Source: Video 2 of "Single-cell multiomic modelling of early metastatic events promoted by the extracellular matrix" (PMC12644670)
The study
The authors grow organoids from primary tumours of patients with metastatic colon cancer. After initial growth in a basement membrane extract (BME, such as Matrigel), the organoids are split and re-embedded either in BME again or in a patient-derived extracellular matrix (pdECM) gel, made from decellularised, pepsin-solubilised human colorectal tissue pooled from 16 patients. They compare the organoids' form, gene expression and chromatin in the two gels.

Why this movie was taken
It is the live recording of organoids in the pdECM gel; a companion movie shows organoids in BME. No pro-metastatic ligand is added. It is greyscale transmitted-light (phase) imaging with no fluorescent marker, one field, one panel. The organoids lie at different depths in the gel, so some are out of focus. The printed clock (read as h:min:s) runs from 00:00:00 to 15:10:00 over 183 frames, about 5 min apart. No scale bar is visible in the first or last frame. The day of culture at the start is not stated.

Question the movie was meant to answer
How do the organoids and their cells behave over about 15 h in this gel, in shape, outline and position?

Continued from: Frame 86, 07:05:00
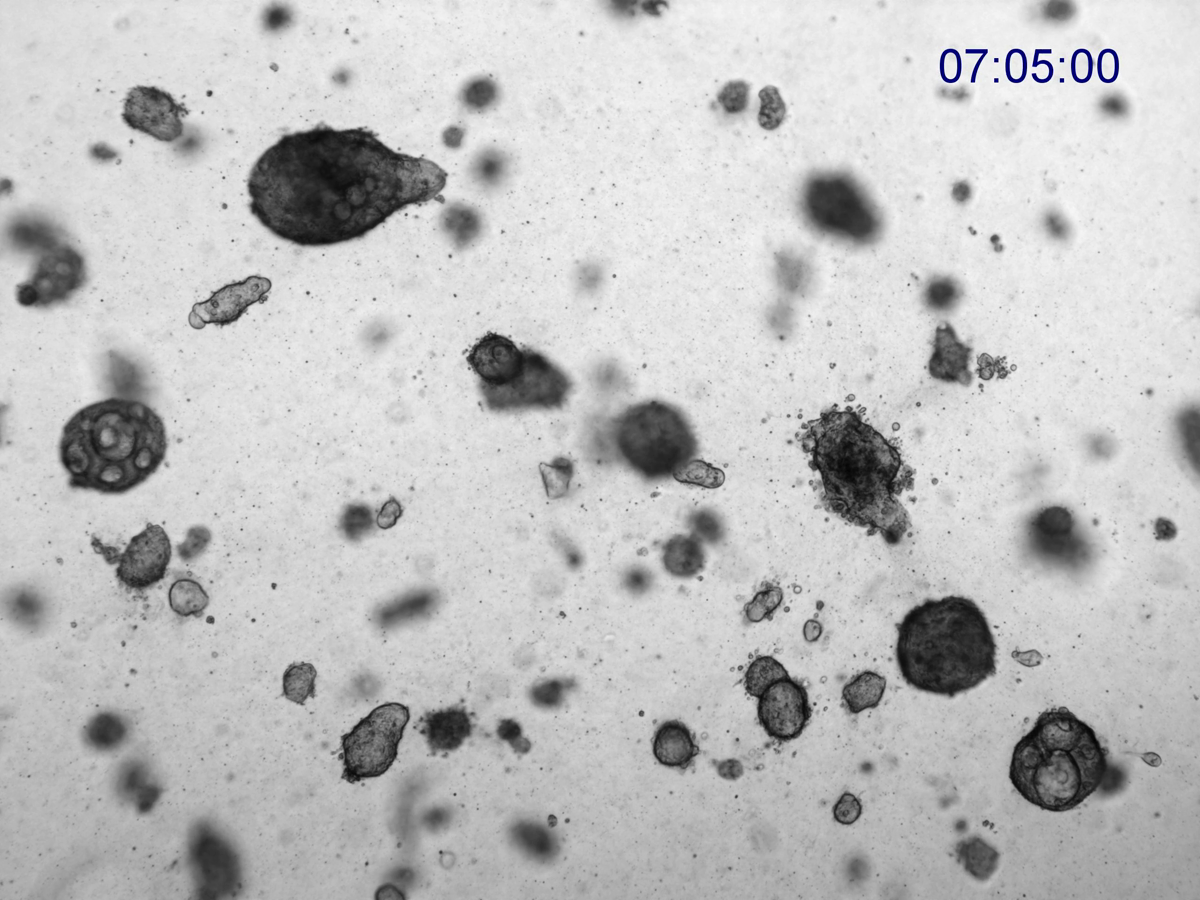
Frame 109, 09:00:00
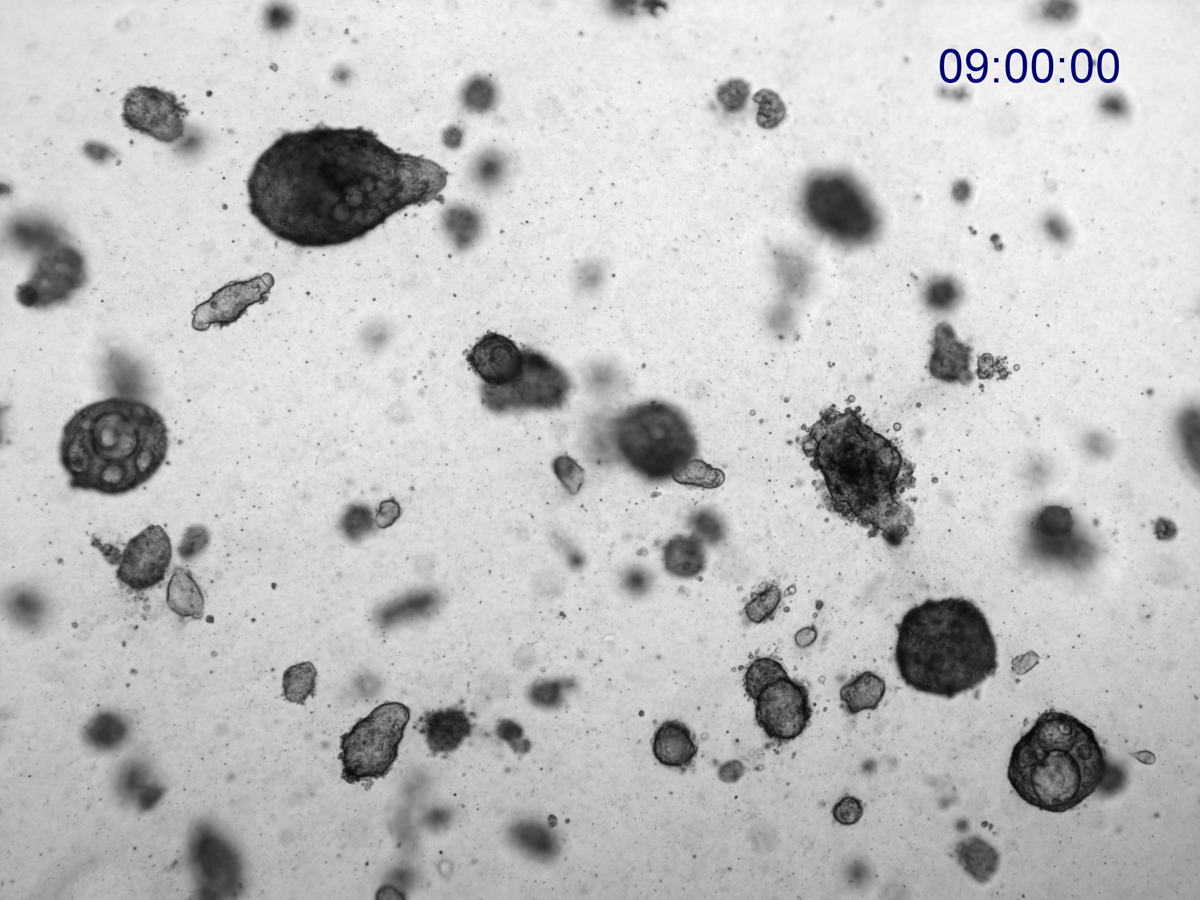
Single cells now leave the ragged organoid. The fan-ended cell loses its thread to the rim, becomes a long spindle in the gel and rounds into a small sphere by about 08:15. A second small body, trailing a fine, straight thread, then moves away from the organoid and seems to drag a pair of specks that had lain still until then; by 09:00 it has carried them almost half the dense organoid's diameter, the fastest travel so far. The moved specks show that something pulls or pushes on the matrix. Whether these are tumour cells or another motile cell type is unknown.

The flat cell beside the central organoid becomes a compact teardrop overlapping the blurred dark body. The dark body stays where it was; only the flat cell's free end swings round toward the central organoid. That shows contact or overlap at another depth, not the two moving as a pair.

The smooth round body below the many-lumen organoid's neighbour becomes angular after about 07:45 and a tapered spindle by 09:00, probably by gripping the gel anew. The cell beside the dense organoid becomes short and angular, and the oval cell moves closer to the lower multi-lumen organoid. The rod-shaped organoid's end lobe partly draws in, so it was reversible, as a bleb would be.

The large organoids keep their place and main lumens and grow slowly.

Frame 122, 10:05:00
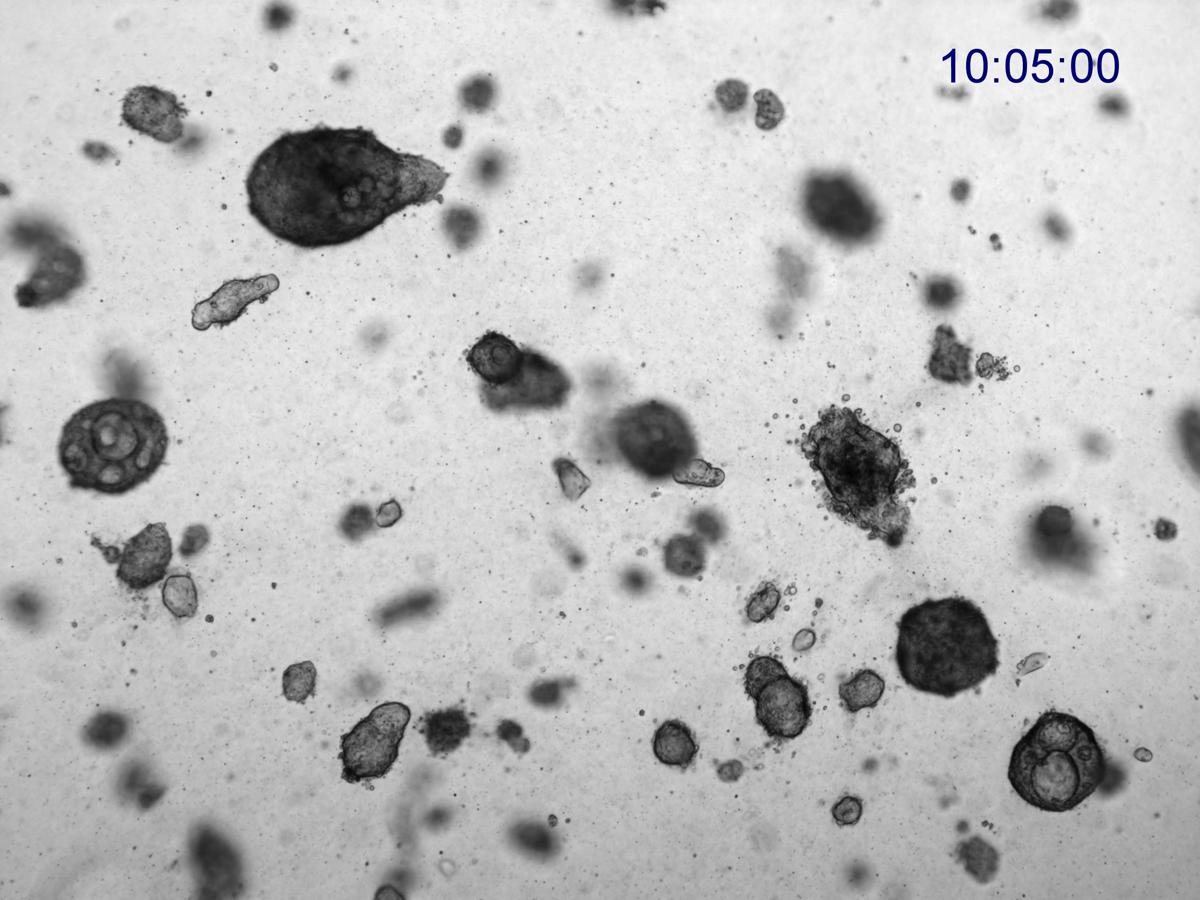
The small groups and single cells switch shape again, and they do so out of step: two round up while two spread. This argues against a shared cause such as gel contraction and favours each cell adjusting its own adhesion and actomyosin tension. The tapered spindle below the many-lumen organoid's neighbour draws in its points, mostly after 09:30, and becomes a compact oval, its second rounding. The cell beside the lower multi-lumen organoid loses its tail and rounds up, having moved little.

Meanwhile, the cell beside the dense organoid stretches into a thin spindle. The flat cell beside the central organoid broadens into a wedge, with its narrow end still over the unmoving dark body, so its earlier compaction was temporary; lasting overlap fits contact but does not prove attachment.

The specks pulled away from the ragged organoid come to rest by about 09:30 and their thread is no longer visible, so the body that moved them has let go, probably after moving out of the focal plane. The cell that left earlier stays a small sphere in the gel.

The rod-shaped organoid lengthens slightly at one end. The large organoids keep their lumens and positions, so what leaves is single cells, not groups.

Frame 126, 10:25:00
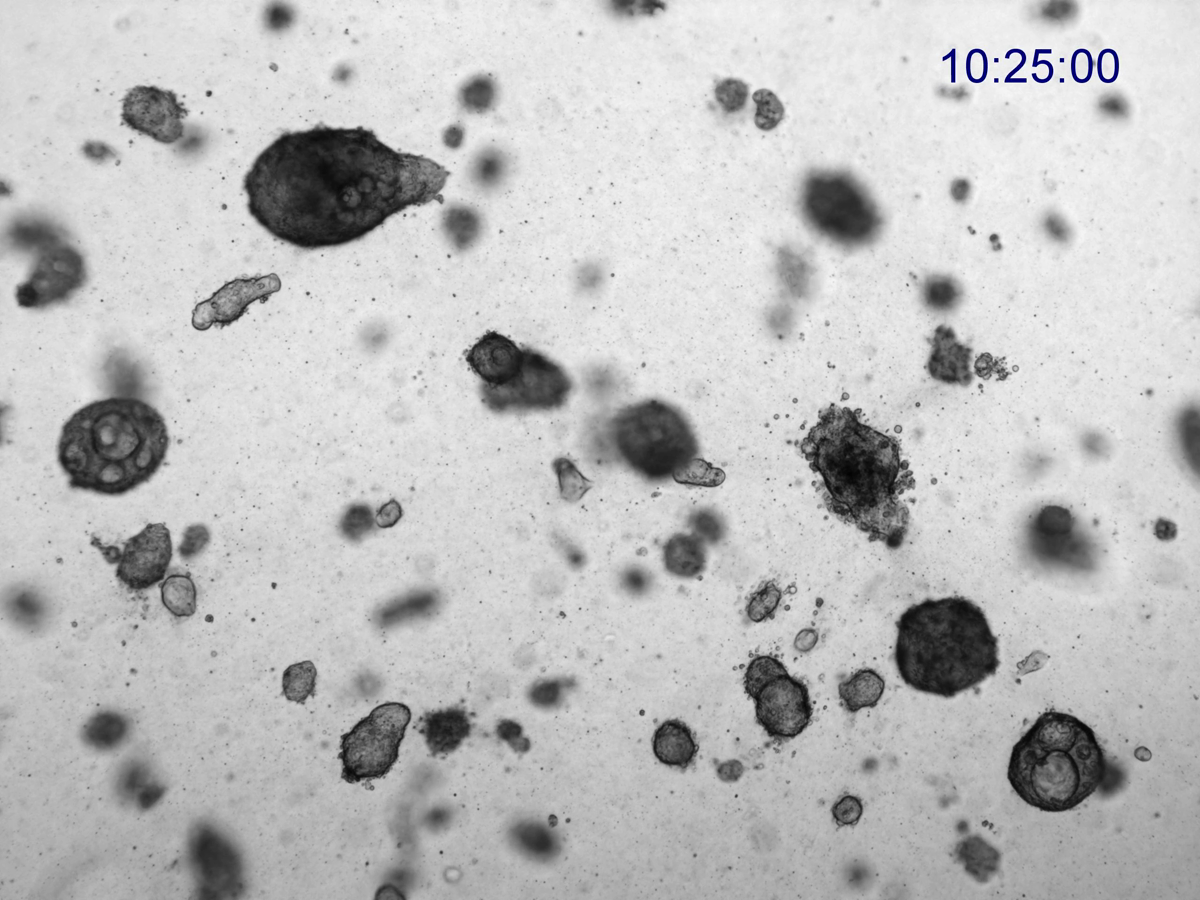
The flat cell beside the central organoid is spreading again: within twenty minutes its broad end fans into a thinner, more angular edge with a pointed corner, while its narrow end still overlaps the blurred dark body. This continues the widening seen earlier and is probably actin-driven protrusion followed by new grip on the gel. The cell barely moves, so spreading and travel are separable here; since the dark body has never moved with it, the two may only overlap.

The thin cell beside the dense organoid becomes slightly broader and less sharply pointed, a small step in its usual cycle. The oval group below the many-lumen organoid's neighbour stays compact, so its second rounding is holding for now.

No new cell leaves the ragged organoid in these twenty minutes, and the large organoids keep their outlines, lumens and places. Reshaping in tens of minutes thus remains a feature of small, loosely connected groups, while cohesive epithelia change more slowly.

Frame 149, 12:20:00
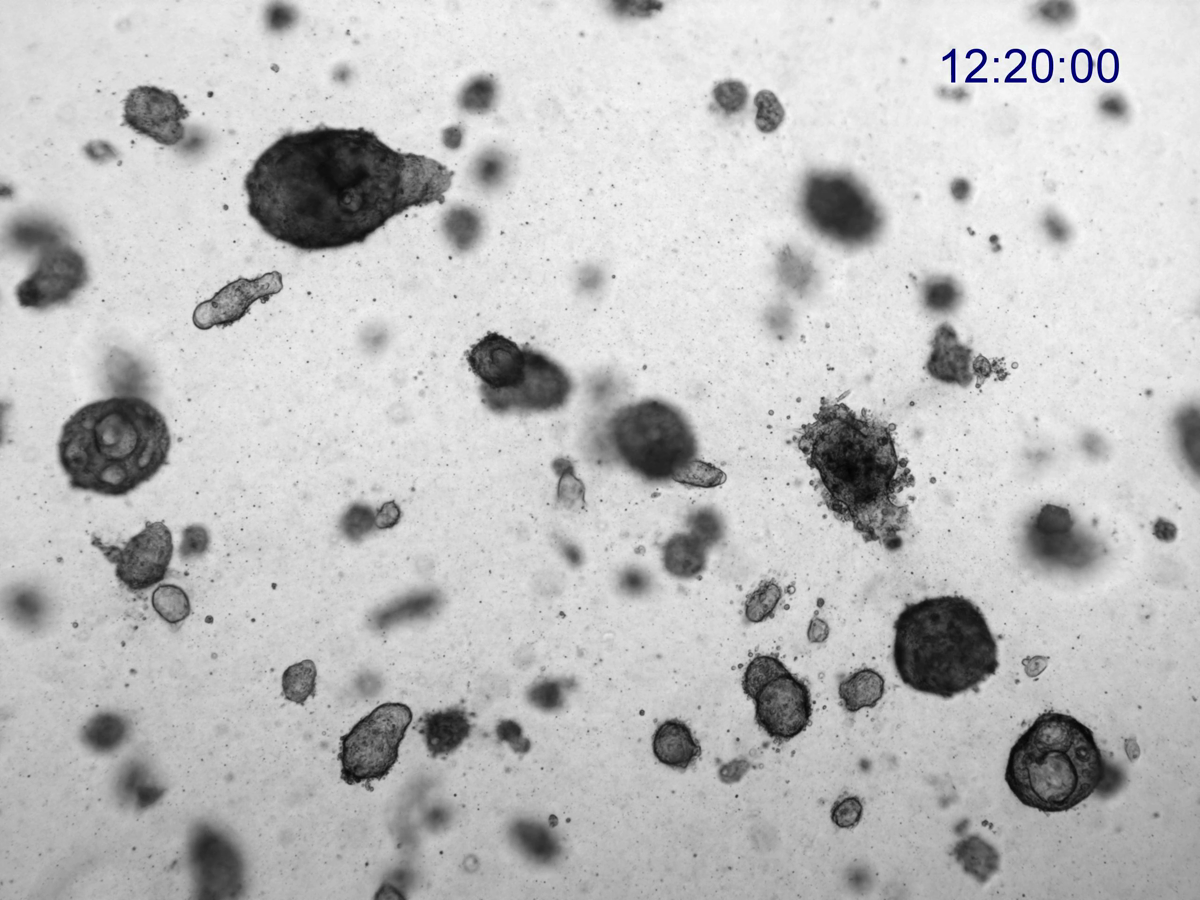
Small cells and groups now move as well as reshape. The round cell beside the lower multi-lumen organoid elongates and shifts toward it and along its rim. A small smooth oval near the touching pair loses its rounded outline by about 11:20 and moves toward the small bodies above it. Their neighbours barely move, so this is probably crawling rather than drift. The cell beside the dense organoid shortens from spindle to rounded by 11:20, then sharpens into a triangle, completing another adhesion and contraction cycle.

The flat cell beside the central organoid moves its main body away from the dark one, leaving a narrow neck over it, while its far edge thins into the gel. The dark body stays put, so the cell is crawling off it. The oval group below the many-lumen organoid's neighbour stays smooth but edges away from it.

The ragged organoid's pale end nearest the dense organoid loses its smooth border. At its opposite rim a rounded body stretches into a slender point between 12:00 and 12:20, and fine processes appear on the side facing the central organoid. Such quick stretching fits living, protruding cells better than fragmentation, although debris may be mixed in.

The large organoid's extension advances by a small but measurable step and its tip is pointed; the main lumens persist.

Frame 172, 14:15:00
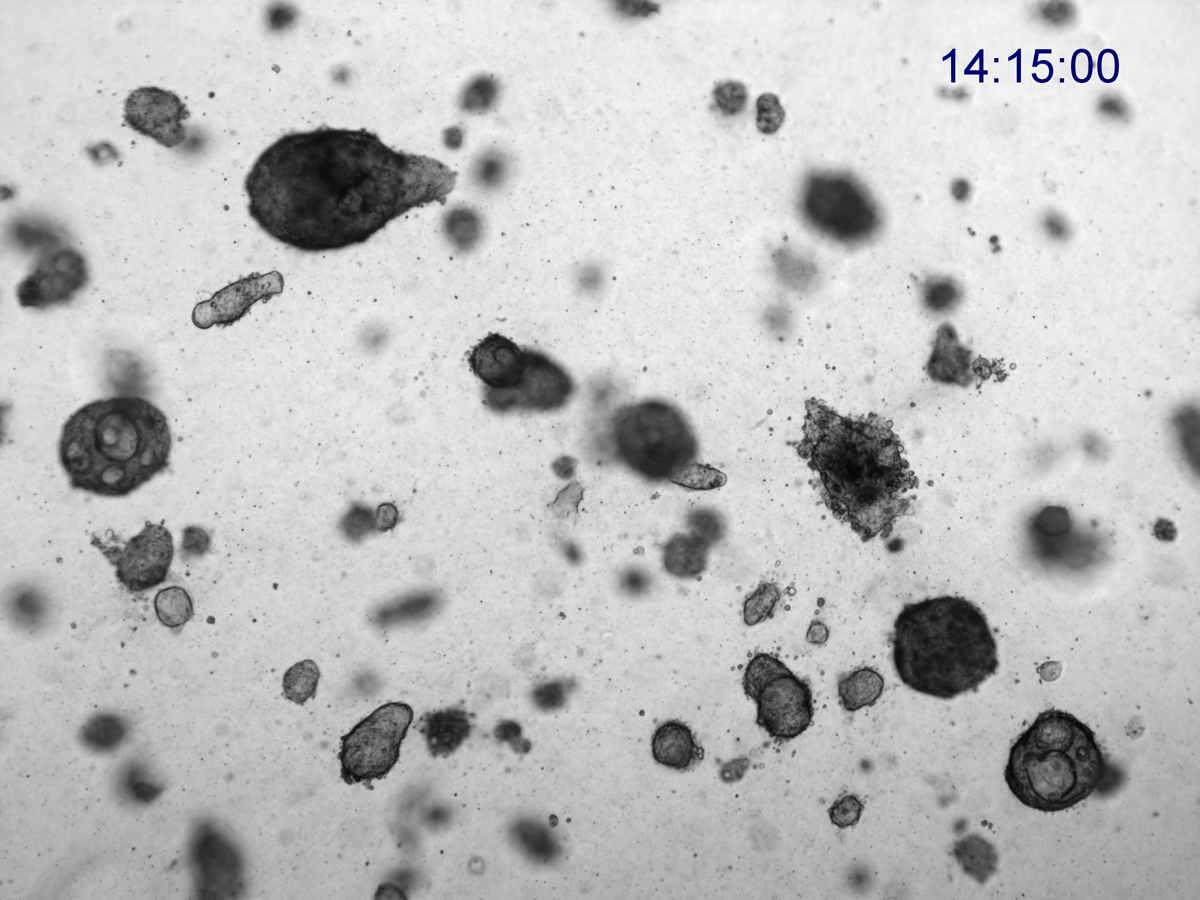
The ragged organoid pulls its loose margin into an angular outline while another thin cell leaves it. The slender rim body rounds up again by about 12:50, so it was a brief protrusion. The fine processes facing the central organoid extend outward on a thread, fan out at about 12:45, and become a long spindle lying free in the gel by about 13:25. Meanwhile the margin farthest from the dense organoid builds into a corner, and the pale end nearest it draws off a blurred dark body and tightens into a straight edge between pointed corners. Cells there probably spread, grip the gel and pull on one another, so fragmentation is not the main event.

The flat cell beside the central organoid thins to a narrow link and then separates from the dark body by about 14:15. It has crawled past that body, which stays behind.

The cell beside the dense organoid rounds up while moving away from it, so shape and travel again vary separately. The cell beside the lower multi-lumen organoid spreads thin and moves along and away from the rim; its faint, speckled look is that of a flattened cell, and its continued travel argues against death.

The many-lumen organoid gains a second pointed corner. The large organoid's extension tapers more smoothly and lengthens slightly, and the main lumens persist.

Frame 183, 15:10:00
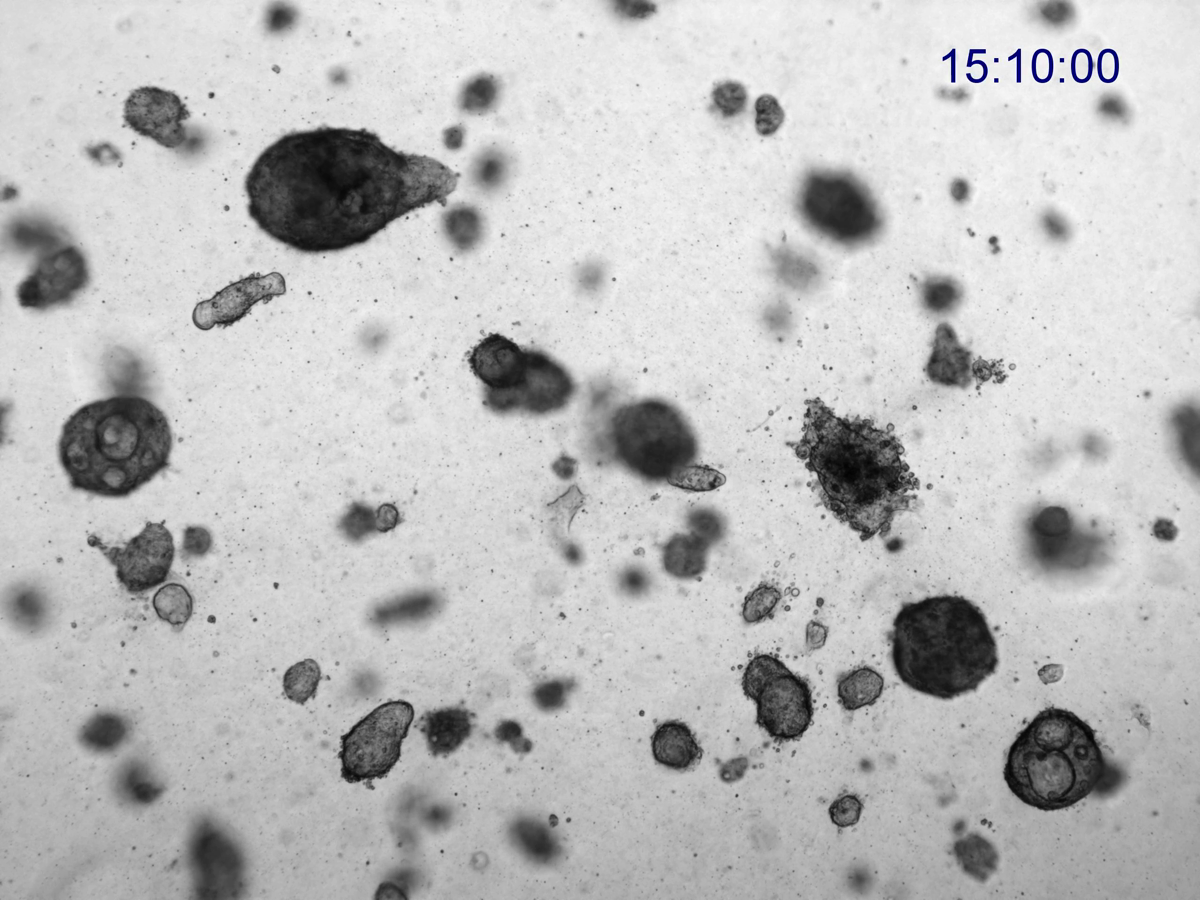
Single cells are still moving as the recording ends, while the large organoids hold their lumens and places. The flat cell beside the central organoid lengthens and draws out a narrow tail on the side away from the dark body it left, toward a different blurred body. The gap to the first one stays clear, so that separation holds. The cell beside the lower multi-lumen organoid moves on with a curved rear edge and a short tail, so it is alive and crawling. The spindle that left the ragged organoid gathers into two small swellings joined by a thread.

At the organoid below the many-lumen one, a small ringed body that had emerged from the rim travels along a tapered arm and settles on its tip by about 15:05. The arm was already there, so what moves is probably one cell or a cluster. The small oval near the touching pair becomes angular, and the cell beside the dense organoid flattens slightly.

The ragged organoid keeps its angular outline and fringe. The large organoid's extension gains a little more: over 15 hours the organoid has lengthened by about a tenth and its outline area has grown by about 17%, and other sharply focused organoids grew 15 to 24%. This gel thus supports growth, repeated protrusion and single-cell departure and return, but large organoids show no collective invasion.

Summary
The organoids are colon cancer epithelia whose junctions, cortical tension and matrix grip jointly set their shape. The large ones stayed in place and kept their main lumens, but grew steadily: sharply focused ones gained about 15 to 24% in outline area over 15 hours. Small groups and single cells were far more active. The pale sheet beside its larger neighbour was spread and tethered to it at 03:15, let go by 03:55, was round by 05:10, spindly by 09:00 and oval again by 10:05. The cell beside the dense organoid alternated between spread and compact forms, probably through cycles of adhesion and actomyosin contraction.

Single cells also travelled. One moved off the lower multi-lumen organoid on a thin strand by 03:15, rounded, came back along the same line by 09:00, then spread and crawled away again. A flat cell crawled up to a fixed dark body beside the central organoid, overlapped it from about 06:10 and crawled off it by 14:15. The ragged organoid took in one slender body by 02:30 and released thin cells at about 07:05, 08:15 and 13:00, while its margin became an angular sheet. The large organoid's extension changed from blunt and rough to smooth and pointed, and advanced slowly as the whole organoid lengthened by about a tenth.

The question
The movie largely answers it for this field. Large organoids hold position, keep their lumens and enlarge slowly; small groups change shape reversibly; single cells leave, return and crawl. Frames at 03:15, 07:05, 08:15, 13:25 and 15:10 show the departures best; 10:25 shows spreading without travel. No large organoid invades as a group. In the companion recording in BME, small bodies mostly stay round and in place, while large organoids also grow and bud, and one pushes out a stalked knob after about 10 h. That fits a matrix effect on small cells: intestinal tissue gels are about half collagen by matrisome content, against 0.4% in Matrigel (PMC8967832, porcine gel). One field per gel, unknown scale and the absence of markers leave speeds, cell identity and a gel-specific effect unproven.

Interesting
1. Thin cells leave and re-enter organoids on long threads, and one apparently dragged specks of matrix with it at about 08:15 to 09:00. They may be epithelial cells with a partial mesenchymal state, or contaminating stromal or immune cells. Confidence is high for the movement and low for identity. EpCAM, vimentin and CD45 staining after live tracking, with collagen reflection imaging to see fibre pulling, would decide.

2. The tiny angular group near the ragged organoid does not simply fall apart. Its beads were already there at 00:00 and spread somewhat, while its rounded part stayed whole and put out a foot between about 11:25 and 14:15. A living cell or cluster may sit beside apoptotic debris. Confidence is moderate. Live caspase-3/7 and membrane-integrity dyes would test it and would also classify the ragged organoid's fringe.

3. The rod-shaped organoid lengthens by about 30% and gains about 40% in area, more than the larger organoids measured, with clear lobes forming and withdrawing at its ends. Directed growth, blebbing or fluid swelling could explain this. Confidence is high for the shape and low for the mechanism. LifeAct imaging with ROCK or myosin inhibition, osmotic shifts and an EdU pulse would help. In the many-lumen organoid, which widens by about a tenth, small side compartments fade; they may merge as fluid accumulates, as microlumens do in pancreatic cancer organoids (PMC11269295), but rotation or focus could mimic it.

